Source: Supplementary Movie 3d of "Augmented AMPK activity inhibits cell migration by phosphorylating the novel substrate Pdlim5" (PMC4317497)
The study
The authors ask how the energy-sensing kinase AMPK affects cell migration and the actin cytoskeleton, using cultured mouse cells in which AMPK or its substrate Pdlim5 is altered, activated or removed.

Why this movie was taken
It is one of a set of four scratch assays comparing wild-type and AMPKα1/α2 double-knockout (AMPK-null) mouse embryonic fibroblasts, each with or without AICAR, a drug that cells convert to an AMP analogue and that activates AMPK. This one should be AMPK-null cells with 1 mM AICAR; the presence of AICAR is given by the caption, the genotype is inferred from the panel order. Cells were plated on collagen-coated glass and, 8 h later, a strip was scraped clear with a pipette tip. Single-panel differential interference contrast (DIC) images, no fluorescent marker, every 5 min for 8 h in an incubator microscope. No clock or scale bar is visible; the dark corners are outside the lit field.

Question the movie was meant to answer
How do cells lacking AMPK behave at the edge of a scratch when AICAR is present?

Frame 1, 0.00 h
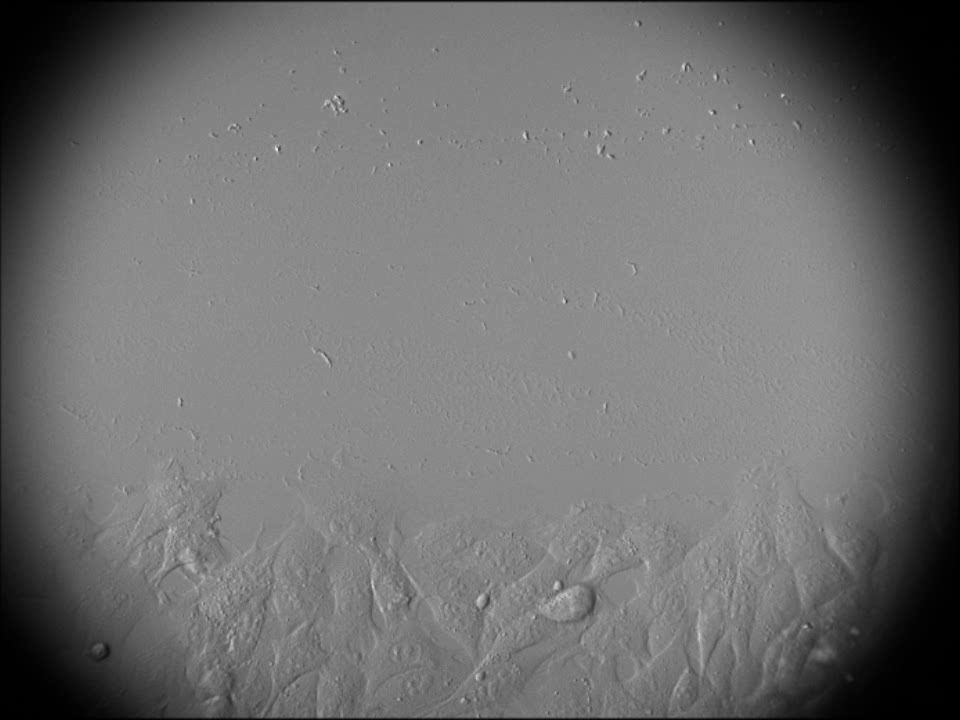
A sheet of mouse embryonic fibroblasts borders a strip of collagen-coated glass that the scratch has stripped of cells. Cells at such an edge lose neighbours on one side and normally polarise toward the open space: Rac-driven, Arp2/3-branched actin pushes out a flat lamellipodium, integrins grip the collagen, and myosin II pulls the body forward and releases the rear. AMPK is thought to tune this actin machinery, partly through its substrate Pdlim5. AICAR becomes ZMP, an AMP mimic that binds AMPK's γ subunit, but these cells presumably lack both catalytic α subunits. The movie therefore serves as a specificity control: if AICAR acts on migration only through AMPK, these cells should still advance, whereas slowing would point to another ZMP target.

The front is intact and apparently already polarising. Several edge cells taper toward the gap and end in thin, ruffled sheets, most clearly in the wedge-shaped group near the right end of the front, while cells between them lag. Behind them, well-spread fibroblasts lie close together with small gaps, and a few rounded cells could be dividing, damaged or poorly attached. The cleared area holds only scattered remnants, probably debris and residual matrix. One frame cannot show speed, or whether these protrusions are extending or retracting.

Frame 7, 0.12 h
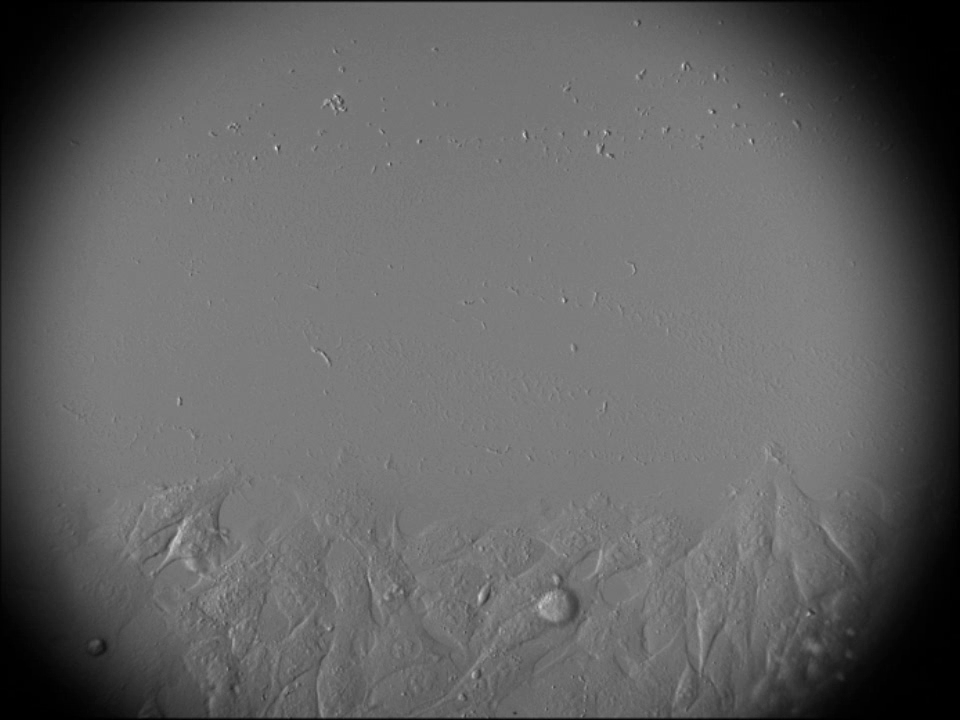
The edge cells are remodelling their protrusions while the front as a whole stays put. In the wedge near the right end, the broad, ruffled fan has given way to one narrow, ruffled tip, slightly farther into the gap, with smooth concave sides. The lamella beside it has probably withdrawn: where adhesions fail, myosin II can pull the membrane back, while actin assembly persists at the tip that still holds. At the left end, the cluster's forward point has pulled back as a neighbouring cell reaches out beside it. So protrusive and contractile machinery both work here, presumably without AMPK, but protrusion is not yet net migration.

Behind the front, the bulky teardrop-shaped cell has withdrawn its tapered end and become nearly spherical. Mitotic rounding is plausible, but detachment or death could look the same; daughter cells would settle it. These changes arrive in one abrupt step, so their speed cannot be resolved.

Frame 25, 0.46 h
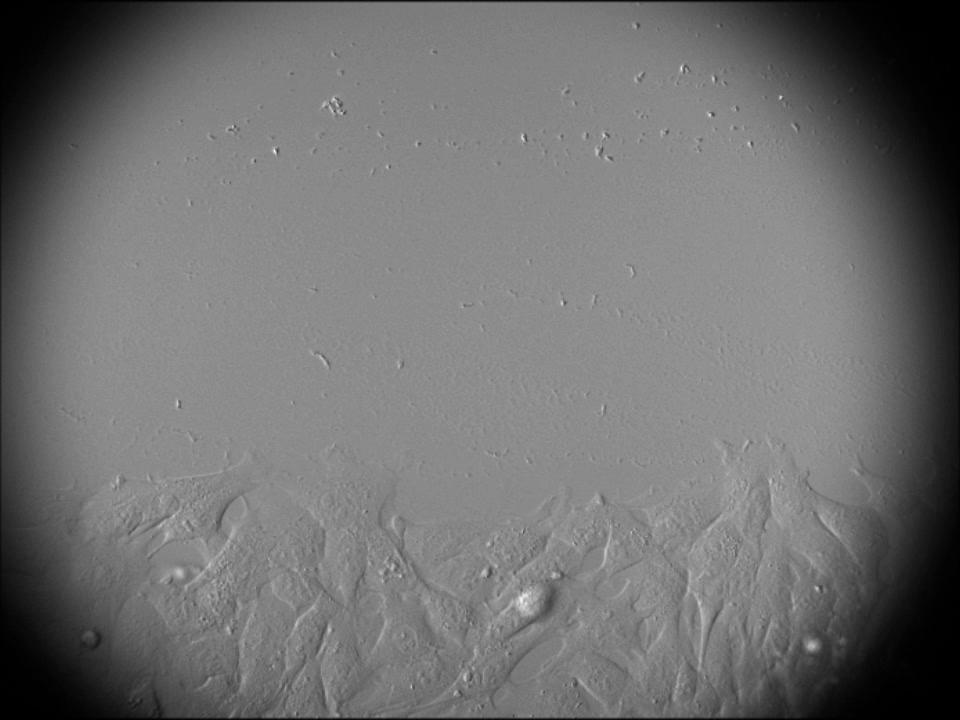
The edge cells are turning local probing into broad protrusion, and parts of the front now gain ground. In the wedge, the cell beside the single ruffled tip pushes out its own lamella over about 20 minutes, until the two share a wide front with several ruffled points. The original tip itself barely moves forward, so the gain comes mainly from the flank. Branched actin assembly is probably outpacing retraction there, while the smooth concave side held between adhesions suggests contractile tension. Farther right, a neighbour extends a thin process.

Toward the left, cells flatten and spread over much of the bare pocket between them, and the neighbouring cluster advances a broad ruffled edge. The middle of the front lags. AICAR therefore does not abolish protrusion in these presumed AMPK-null cells, though its effect on speed needs the untreated control.

The rounded cell shifts slightly and becomes less circular, but no daughters appear, so mitosis remains unproven.

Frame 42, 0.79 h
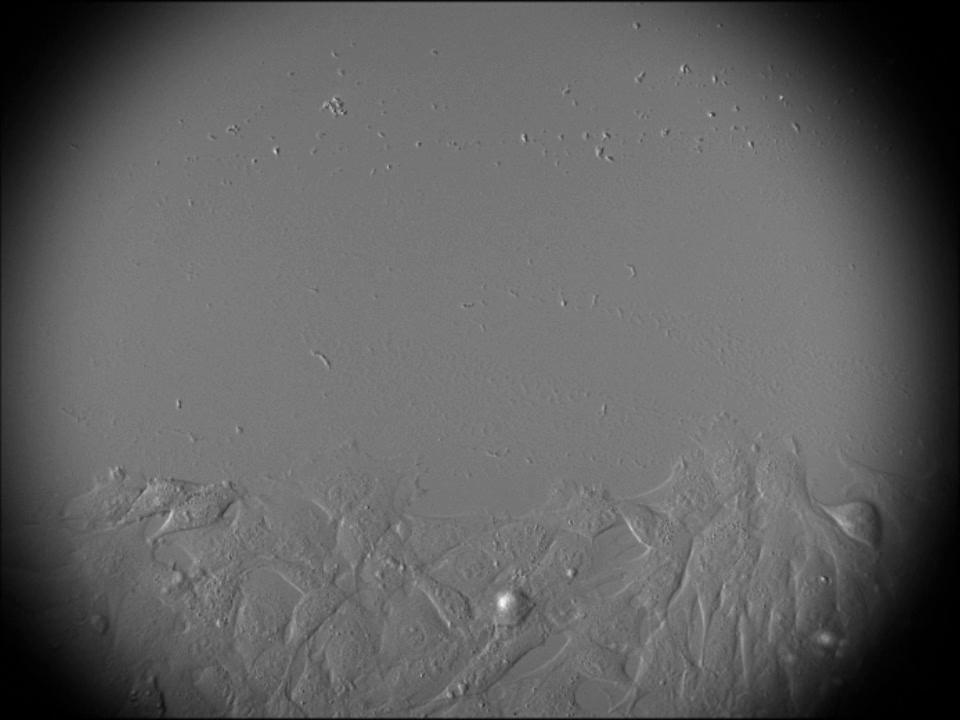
The edge cells advance locally by coupling protrusion to contraction, and the two do not balance everywhere. In the wedge, the left-hand tip spreads into a broad ruffled fan that moves farther into the gap, and the granular body behind it follows, suggesting real translocation. The cell on its left also gains ground, with a smooth concave border strung between its adhesions, as expected under actomyosin tension.

On the wedge's right flank, a flat cell loses its stretched outer connection, becomes triangular, then gathers into a thick, rounded teardrop still tethered to the wedge. Mitotic entry would do this, because a cell preparing to divide gives up most of its adhesions and stiffens its cortex; outer adhesions failing under myosin II pull would look much the same. A thin neighbour remains spread beyond it. The leftmost cluster briefly extends a fan, then withdraws it, and the middle still lags. Contraction and adhesion turnover therefore persist in these presumed AMPK-null cells with AICAR.

The isolated round cell becomes more compact, still without visible daughters. Changes come in steps, limiting speed estimates.

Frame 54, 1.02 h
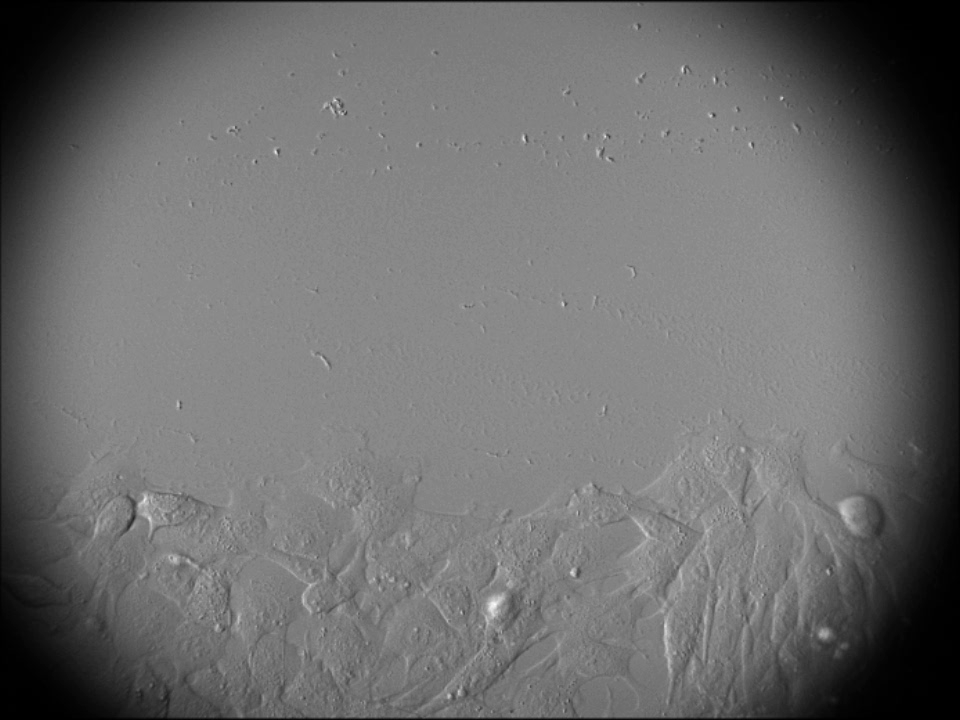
The wedge now advances by widening its protrusions rather than by pushing its tip deeper. The right-hand lead cell, which ended in narrow points, spreads a ruffled fan, probably as branched actin assembles along more of its edge. Its left neighbour rearranges its ruffles but gains almost no distance. Farther left, the concave border on the wedge's flank stays smooth, so tension still holds that edge; it only becomes shorter, as the neighbouring flank cell ruffles forward at its far end.

On the right flank, the teardrop cell becomes almost spherical and its tether thins. Smooth rounding over about half an hour fits mitotic entry better than simple loss of adhesion, but division or respreading would be needed to decide.

The leftmost cells gather into compact bodies while a thin sheet reaches out ahead of them; the middle still lags. The older round cell shows no daughters after nearly an hour, making normal mitosis less likely, though not excluding a delayed one.

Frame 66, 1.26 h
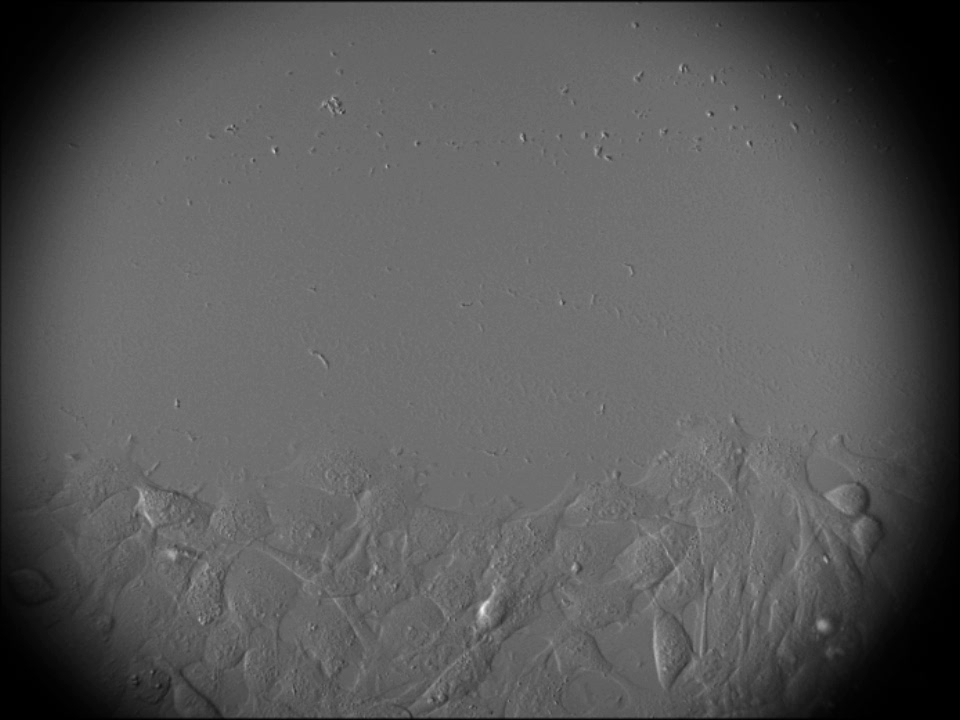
The rounded cell on the wedge's right flank divides. By 1.14 h two smaller, similar-sized cells lie side by side where one sphere had been, so the earlier rounding was mitotic entry. A RhoA-driven actomyosin ring probably pinched the cell in two, though the furrow itself was not captured. By 1.26 h both daughters lose their roundness: the upper tapers toward the wedge along its tether, while the lower elongates away, consistent with early respreading. These presumably AMPK-null cells can thus complete division in AICAR.

The wedge's lead cells reshape their ruffles but scarcely advance. At the left end, the compact oval cell flattens while the edge ahead becomes more pointed, so spreading and local retraction coexist. Behind the wedge, a slender cell shortens into a smooth, thicker lens, perhaps retracting or preparing to divide. The older round cell elongates without visible daughters, which makes respreading or deformation by neighbours more likely than imminent mitosis.

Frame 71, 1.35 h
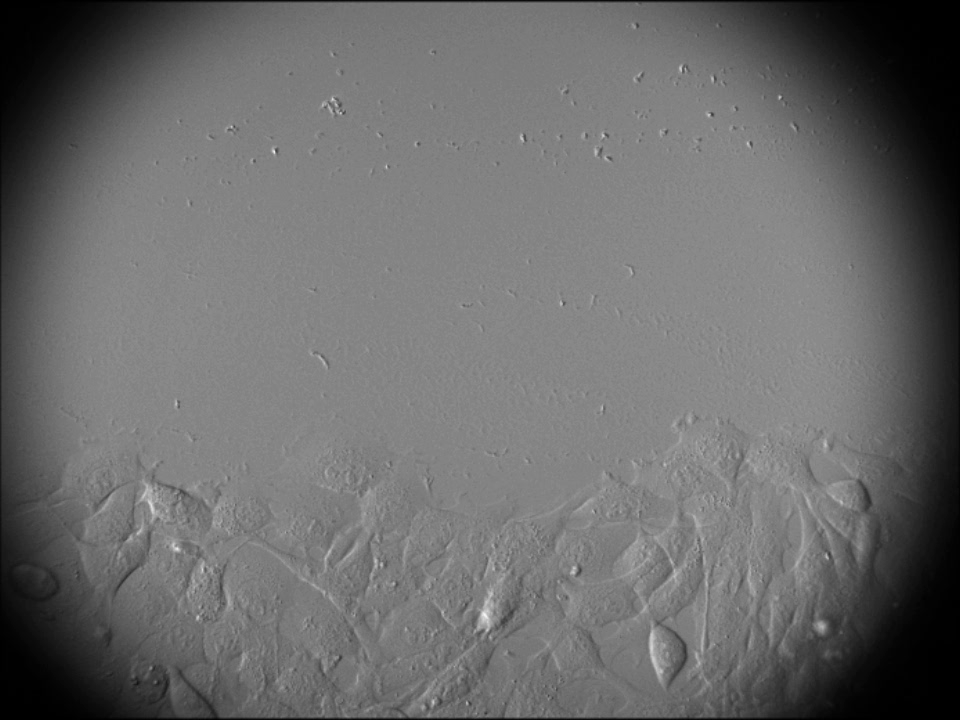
The two daughters leave mitosis at different rates. The lower one loses most of its bulk within this single step and stretches into a long, flattened form along the wedge's flank, while the upper one stays a thick teardrop, still drawn toward the wedge by its tether. Respreading after division normally requires cortical tension to fall and integrin adhesions to rebuild, so the lower daughter has probably regained more grip on collagen or on neighbouring cells. This strengthens the mitosis reading and shows that spreading machinery recovers quickly here, presumably without AMPK.

At the wedge's front, the left lead cell withdraws its narrow right-hand spike while ruffles thicken at its left corner, and the right lead cell broadens its fan only slightly. Their bodies barely move, so protrusion is being redistributed rather than driving migration.

Behind them, the lens-shaped cell shortens further and thickens, with thin strands at its ends. That fits mitotic rounding, but simple retraction remains possible.

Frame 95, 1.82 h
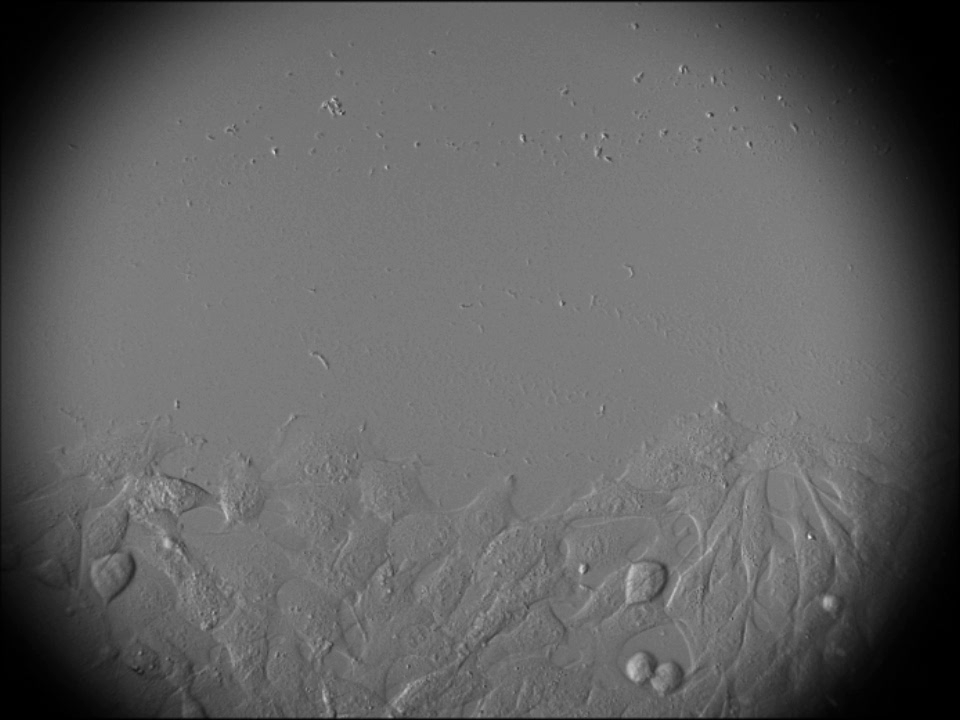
Division is now prominent behind the front, while the front itself gains only modest ground. The lens-shaped cell behind the wedge rounds into a sphere by 1.58 h, and two similar round cells replace it by 1.70 h, so its shortening was mitotic entry. At the left margin, a cell that has only recently rounded is a pair by 1.47 h, and deeper in the sheet a second cell rounds into what is probably another pair. The older round cell in the middle of the sheet does the opposite: it lengthens into a flat, granular body with no second daughter, so its hour or more of rounding ends in respreading, not division. It was probably poorly attached at the start and has now rebuilt its adhesions.

Two more cells, one beside the new daughters and one in the left cluster, draw in their edges and thicken, perhaps preparing to divide. Cell-cycle progression thus continues in AICAR, presumably without AMPK.

The first division's upper daughter has now flattened too. The wedge's lead cells spread and inch forward, while followers stretch into slender bodies converging on them, probably under traction. In the lagging middle, one cell pushes out a pointed protrusion; near the left, another compacts, opening a gap beside it.

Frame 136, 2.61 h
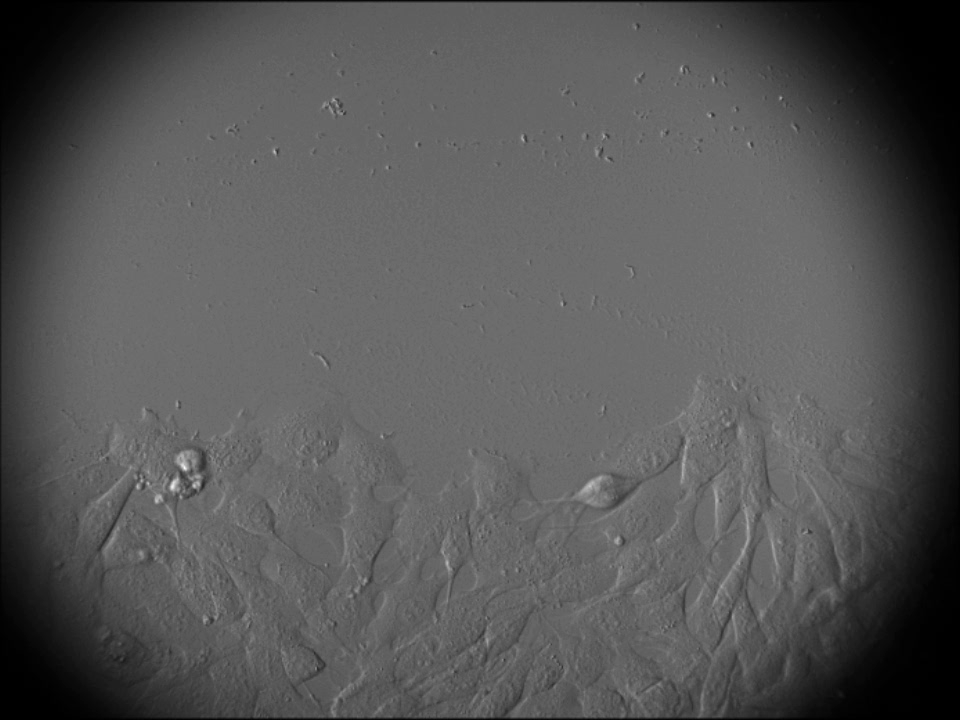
The wedge now makes real forward progress, led partly by a follower. A slender cell pushes up between the two lead cells, reaching the front by about 2.3 h, and the left lead cell's granular body moves forward too, so this is translocation rather than just reshaped ruffles. Followers probably pull on the collagen themselves instead of being passively towed. The left-centre cells also advance a broad lamella, and the lagging middle's pointed protrusion widens.

Both cells I suspected of preparing for mitosis divide, the left one by 1.95 h and the one behind the wedge by 2.09 h; their daughters flatten within roughly half an hour to an hour. In contrast, the compacting cell at the left edge balls up by 2.09 h and breaks into refractile blebs, so its earlier contraction was probably the onset of apoptosis. Scratch damage, light or AICAR toxicity could be responsible.

On the wedge's left flank, an elongated edge cell abruptly thickens into a tailed lens, perhaps entering mitosis or retracting.

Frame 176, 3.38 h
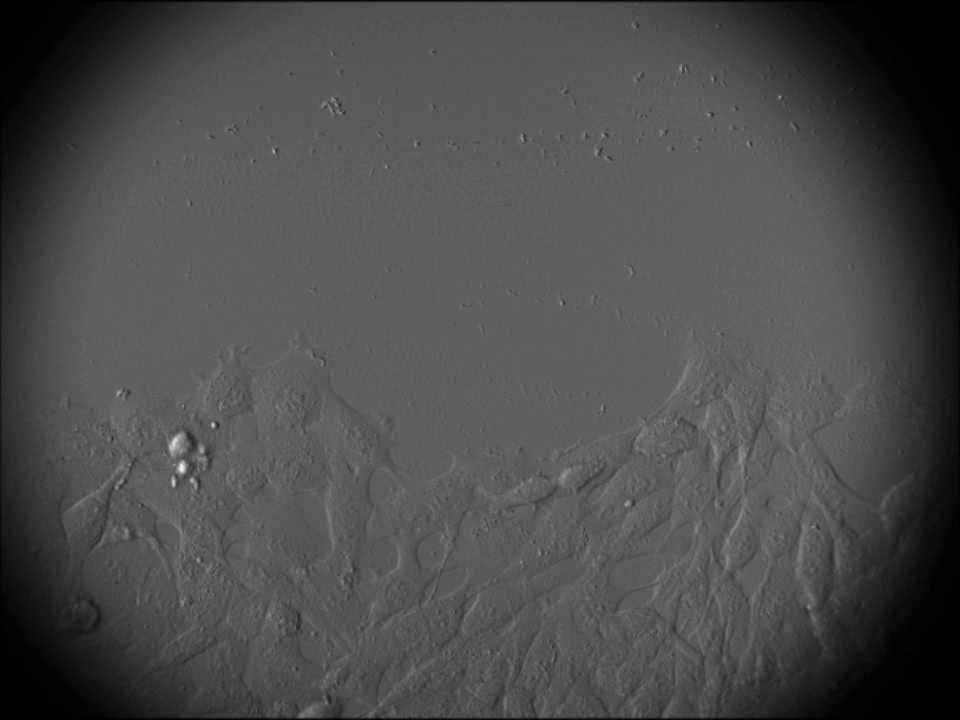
The front now advances as two leading groups with a lagging bay between them. The left-centre cells move farthest: their granular bodies follow the broad lamellae, and their edge reaches a remnant that lay well ahead of it at 2.61 h. At the wedge, the tip narrows as it gains ground, and the lead cell's body, marked by large vesicles, moves up behind it. The densely granular cell just behind slips back and sideways toward the bay, so leader and follower part company, although their overlap makes the border between them uncertain. Adhesions to its flank neighbours may be holding the follower. Smooth concave edges facing the bay suggest sustained actomyosin tension.

The tailed lens on the wedge's left flank was in mitosis: two round daughters appear by 2.94 h and align along the edge by 3.2 h. By 3.38 h one has largely flattened, while the other is still a compact oval, so respreading is uneven and the edge there lags.

On the right flank, cells separate abruptly in the last step, opening a bare pocket, probably as adhesions yield. The apoptotic cell has not been cleared. AICAR clearly permits net advance in these presumed AMPK-null cells.

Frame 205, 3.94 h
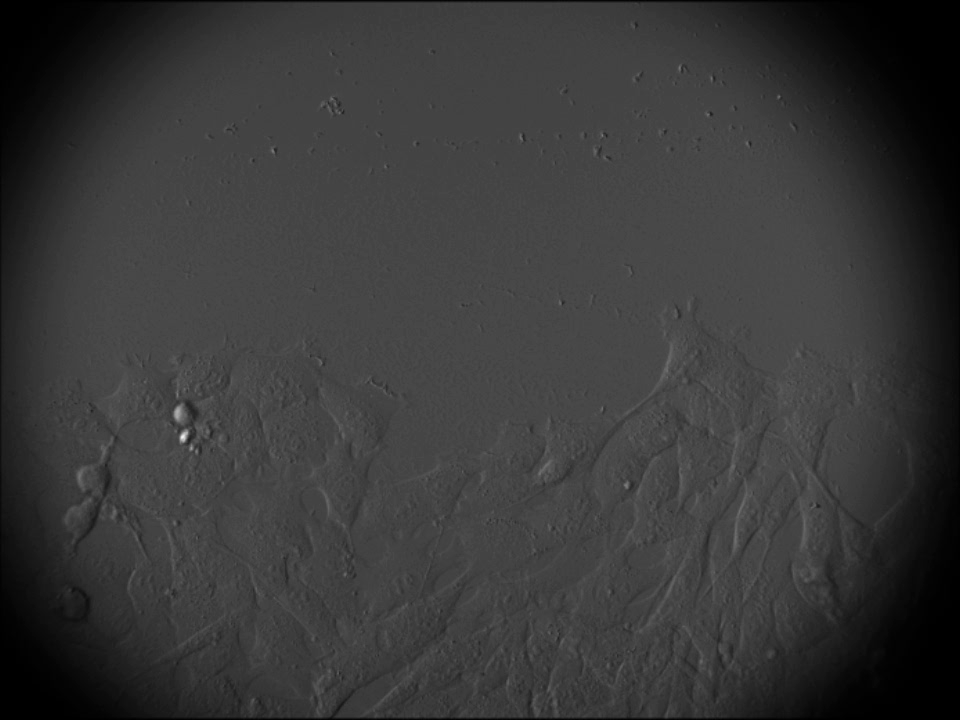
The sheet now advances more evenly, with the lagging bay joining in. Cells in the bay push out lamellae and reduce its depth, while the left-centre group widens along its flanks more than its foremost points advance. The wedge instead extends a thin spike by about 3.57 h, which becomes a knobbed stalk angled toward the bay, with its granular body following. The long concave border beneath it suggests contractile tension between anchored ends. Behind the front, several gaps close, so followers probably spread too. The uncleared apoptotic cell shifts forward, probably carried by its neighbours.

The tapered cell at the left edge rounds from about 3.5 h, is spherical by 3.75 h and becomes two joined round daughters by 3.94 h: mitosis again proceeds, presumably without AMPK. On the wedge's left flank, one of the two daughters remains thick about an hour after division. On the right, the bare pocket enlarges into smooth arcs, consistent with tension in the surrounding cells.

